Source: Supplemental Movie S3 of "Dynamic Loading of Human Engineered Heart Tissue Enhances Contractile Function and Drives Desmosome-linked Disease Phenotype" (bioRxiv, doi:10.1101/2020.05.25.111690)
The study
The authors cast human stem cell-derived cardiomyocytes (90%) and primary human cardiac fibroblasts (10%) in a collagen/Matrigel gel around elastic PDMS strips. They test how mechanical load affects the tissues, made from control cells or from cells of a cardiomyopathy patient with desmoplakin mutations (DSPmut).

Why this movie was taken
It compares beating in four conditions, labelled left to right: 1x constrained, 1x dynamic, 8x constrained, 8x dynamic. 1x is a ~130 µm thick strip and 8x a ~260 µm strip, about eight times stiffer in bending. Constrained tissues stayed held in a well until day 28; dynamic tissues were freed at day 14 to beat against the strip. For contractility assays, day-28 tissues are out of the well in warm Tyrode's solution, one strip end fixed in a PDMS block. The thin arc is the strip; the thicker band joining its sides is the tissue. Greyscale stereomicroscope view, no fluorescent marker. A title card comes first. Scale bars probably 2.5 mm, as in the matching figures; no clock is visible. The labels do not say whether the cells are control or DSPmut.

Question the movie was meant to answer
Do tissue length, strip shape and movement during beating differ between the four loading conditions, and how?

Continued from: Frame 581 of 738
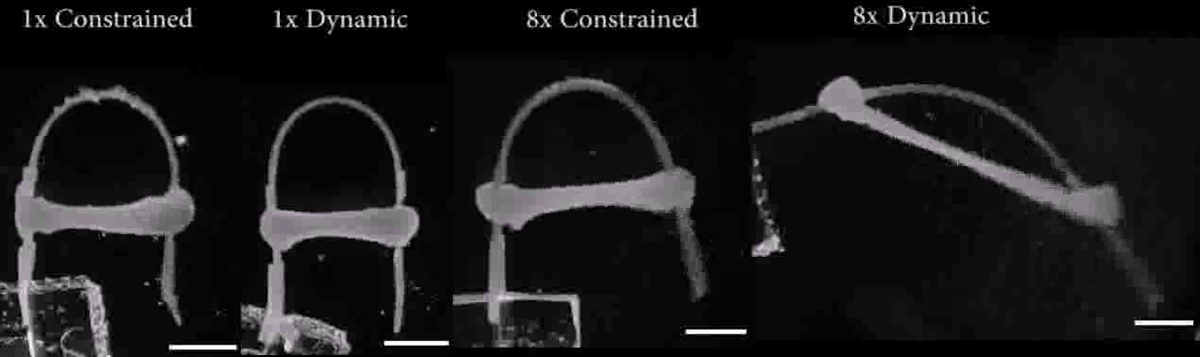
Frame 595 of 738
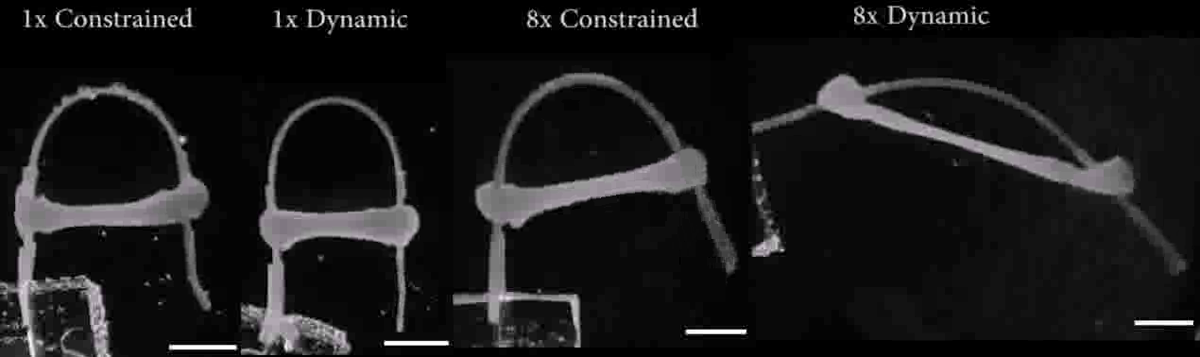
The 8x dynamic muscle comes to rest and proves to be the longest of the four, at just under 12 mm between collars. Its free collar swings out about 0.3 mm past its final position, drops back and nearly settles. Muscle cannot push itself long, so this overshoot fits stored strip energy driving the last re-lengthening, now that few cross-bridges resist.

The 8x constrained cardiomyocytes finish the beat they had begun: the band becomes level at about 1.2 mm shortening, holds there for around five frames, then re-lengthens almost to its sloping rest. The 1x constrained muscle peaks a few frames earlier and is mostly recovered while the 8x constrained one is still held. The 1x dynamic muscle also completes a beat: it draws in by its usual 0.2 mm, holds for several frames and has nearly recovered.

If playback speeds match, the 1x constrained twitch is the brief one: it stays beyond half of its peak for about 7 frames, against 11-12 for both 8x constrained and 1x dynamic. Slower calcium removal or cross-bridge detachment could prolong a twitch, but a stiffer strip alone does not explain this pattern.

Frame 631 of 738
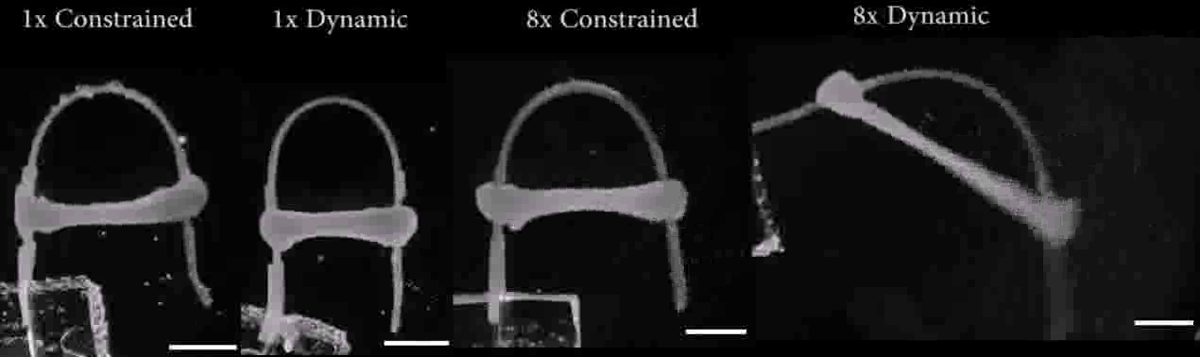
After a long rest, the 8x dynamic muscle fires again. Nothing moves for about 30 frames, then within roughly six its cardiomyocytes draw the collars about 1.5 mm closer, 12-13% of the nearly 12 mm resting span, and curl the shallow strip. That resembles the earlier beat, about 70 frames before, so its large excursion is repeatable. The free collar is still smeared, so it is probably not yet at peak. A still diastole followed by fast onset fits sarcomeres that relax fully and are then recruited almost together by a conducted action potential.

The 8x constrained muscle also rests, then shortens by about 1.1 mm until level, 48 frames after its last onset. The 1x constrained muscle completes its usual 0.5 mm beat in between, whereas those two peaked only a few frames apart last time. If playback speeds match, 1x constrained beats fastest, at 38-40 frames against 46-48 for 8x constrained and 48-49 for 1x dynamic, which may reflect separate spontaneous rhythms rather than loading. The 1x dynamic collar shifts in by about 0.1 mm as another beat begins.

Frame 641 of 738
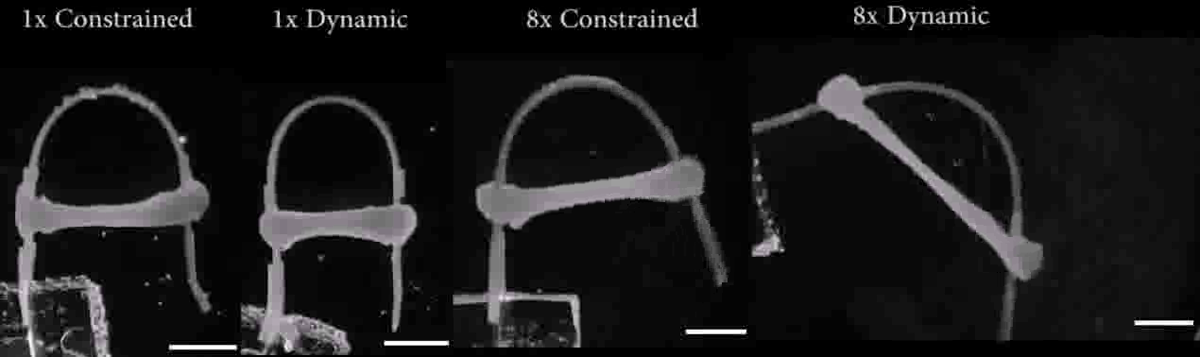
The 8x dynamic muscle reaches its deepest shortening about five frames after the last view, then holds there as relaxation begins slowly. Its collars come to about 10 mm apart, roughly 1.9 mm or 16% below rest. The free collar sweeps almost 3 mm, mostly by rotation, then creeps back only about 0.5 mm. The sharp outlines now show a muscle nearly still at full bend. Early in relaxation, lingering calcium and attached cross-bridges probably still balance the bent strip.

The 8x constrained muscle stays level for at least five frames before its strip re-lengthens it. Its span recovers by about 0.8 mm while the free limb swings out by 2 mm, so release is nearly complete. The 1x constrained collar, which had recoiled slightly above rest, settles back without shortening. The 1x dynamic muscle completes the shortening it had begun, drawing in by its usual 0.2 mm, holds it for several frames and has just started to lengthen again.

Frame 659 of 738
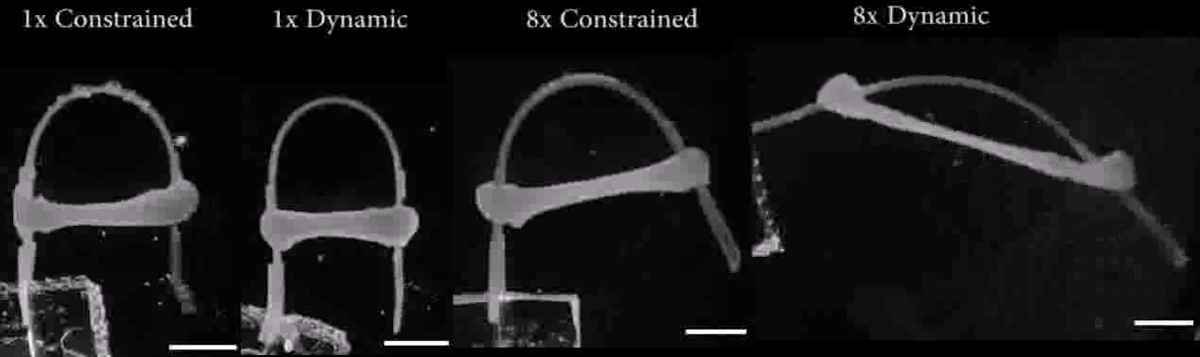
The 8x dynamic muscle relaxes completely, and its strip draws it from roughly 10 mm back to its nearly 12 mm resting span, so this deep beat leaves no residual shortening. Its collars separate by about 1 mm over the first six frames, while the free collar travels only 1.5 mm. Over the next six the collar sweeps more than 3 mm, yet the span gains only 0.6-0.7 mm. The slow-then-fast release described earlier is therefore probably partly strip geometry: the muscle lengthens early as cross-bridges detach, and the late swing is mostly unbending and rotation. A slight overshoot then settles, again pointing to elastic recoil.

The 8x constrained muscle regains its sloping rest within about five frames and stays there. The 1x constrained muscle rests until the last few frames, then shortens abruptly by about 0.4 mm, its free limb smeared, consistent with rapid, coupled recruitment. The 1x dynamic muscle finishes relaxing to its short rest and, in the last few frames, begins to draw in again by about 0.1 mm. That follows its last onset by only 29 frames, but its recording appears to restart in between, so this is not a genuine early beat.

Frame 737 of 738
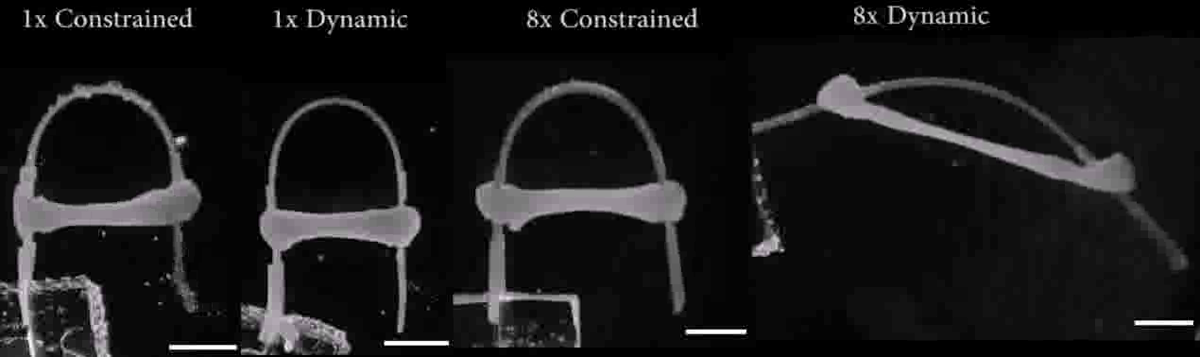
The movie ends with the loading histories still separating the muscles by both resting length and movement. The 8x dynamic muscle rests, then shortens by about 1.9 mm, or 16%, and the strip returns it to its nearly 12 mm rest. This beat copies the first one seen in timing and form, so it is probably that recording replayed; the one interval between distinct beats is about 70 frames.

The 8x constrained muscle completes one beat and begins another, ending level at about 1.2 mm of shortening. The 1x constrained muscle recovers from one twitch, completes a second and is starting a third. The 1x dynamic muscle completes two beats of about 0.2 mm each. All three also appear to be repeating clips, so these beats show little that is new.

Resting length therefore ranks 8x dynamic, 8x constrained, 1x constrained, then 1x dynamic, and movement follows the same order. Freedom to beat probably amplified the strip's influence: the compliant strip let the muscle compact, while the stiffer one kept it stretched and perhaps better aligned. Force, cell genotype and variation between tissues remain unresolved.

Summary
Fibroblasts and matrix probably sustain the resting tension that bends each strip. Coupled cardiomyocytes add a brief twitch, and strip recoil helps re-lengthen the muscle. After a title card, 1x constrained appears by frame 151, already bent. It shortens repeatedly by about 0.5 mm from a 6 mm rest, recovering by frame 271. 1x dynamic, visible by frame 275, rests near 5 mm and beats throughout, drawing in by only 0.2 mm each time (first by frame 287). 8x constrained, present by frame 401, rests near 8 mm. Its beat, under way at frame 431, reaches about 1 mm at frame 433 and 1.2 mm at its peak. 8x dynamic, present by frame 557, settles just under 12 mm by frame 595. It shortens by about 1.9 mm just before frame 641 and is fully re-lengthened by frame 659. All four recover their resting spans between beats, so no residual shortening is seen. Each panel appears to replay a short recording (two beats in 8x dynamic, three in the others), so later beats are not independent evidence. No clock is visible, so frame numbers serve as times.

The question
Yes, length, strip shape and movement all differ, although each condition is represented by one tissue. At rest, 1x dynamic is shortest on the tightest arch, then 1x constrained, then 8x constrained on a splayed arch; 8x dynamic is longest on a shallow arc (frames 271, 275, 401, 595, 737). Shortening follows the same order: about 0.2, 0.5, 1.2 and 1.9 mm, or 4, 9, 14 and 16% of resting length. Freedom to beat goes with a shorter, less mobile muscle on the thin strip but a longer, more mobile one on the thick strip. The movie answers the visual comparison clearly, but cause, force and reproducibility only partly. The paper's strip simulation gives roughly nine times more force for similar bends of the thick strip, so both 8x muscles probably carry more tension. Genotype is unstated, although 8x dynamic resembles the control rather than the DSPmut tissue in the companion movie, and rotation exaggerates its swing.

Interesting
1. Twitch length does not simply follow strip stiffness. The muscles stay beyond half-peak for about 7 frames in 1x constrained, 11-12 in both 1x dynamic and 8x constrained, and 17 in 8x dynamic, while beats recur every 38-40, 48-49, 46-48 and 70 frames. Longer twitches go with longer intervals, so slower beating may prolong activation, or load history may slow calcium removal; in rat engineered heart tissue with raised afterload, relaxation time lengthened by about a third and force fell (PMC3505530). Confidence is low, because pacing and playback speed are unknown. Test by pacing all tissues equally while imaging calcium and voltage.

2. 8x dynamic swings late in relaxation and overshoots its resting position, as if strip recoil drives the last re-lengthening. Confidence is moderate for recoil and low for any benefit to relaxation. Test by comparing calcium decay with muscle length, and by releasing passively bent strips with contraction blocked by blebbistatin.

3. 1x dynamic barely shortens from its short rest, yet holds that shortening as long as 8x constrained does. Its sarcomeres may sit too short to generate much more force, or compacted matrix may resist shortening. Confidence is low; fewer active cells would look similar. Test by measuring force across imposed lengths, with sarcomere and collagen imaging and calcium mapping.

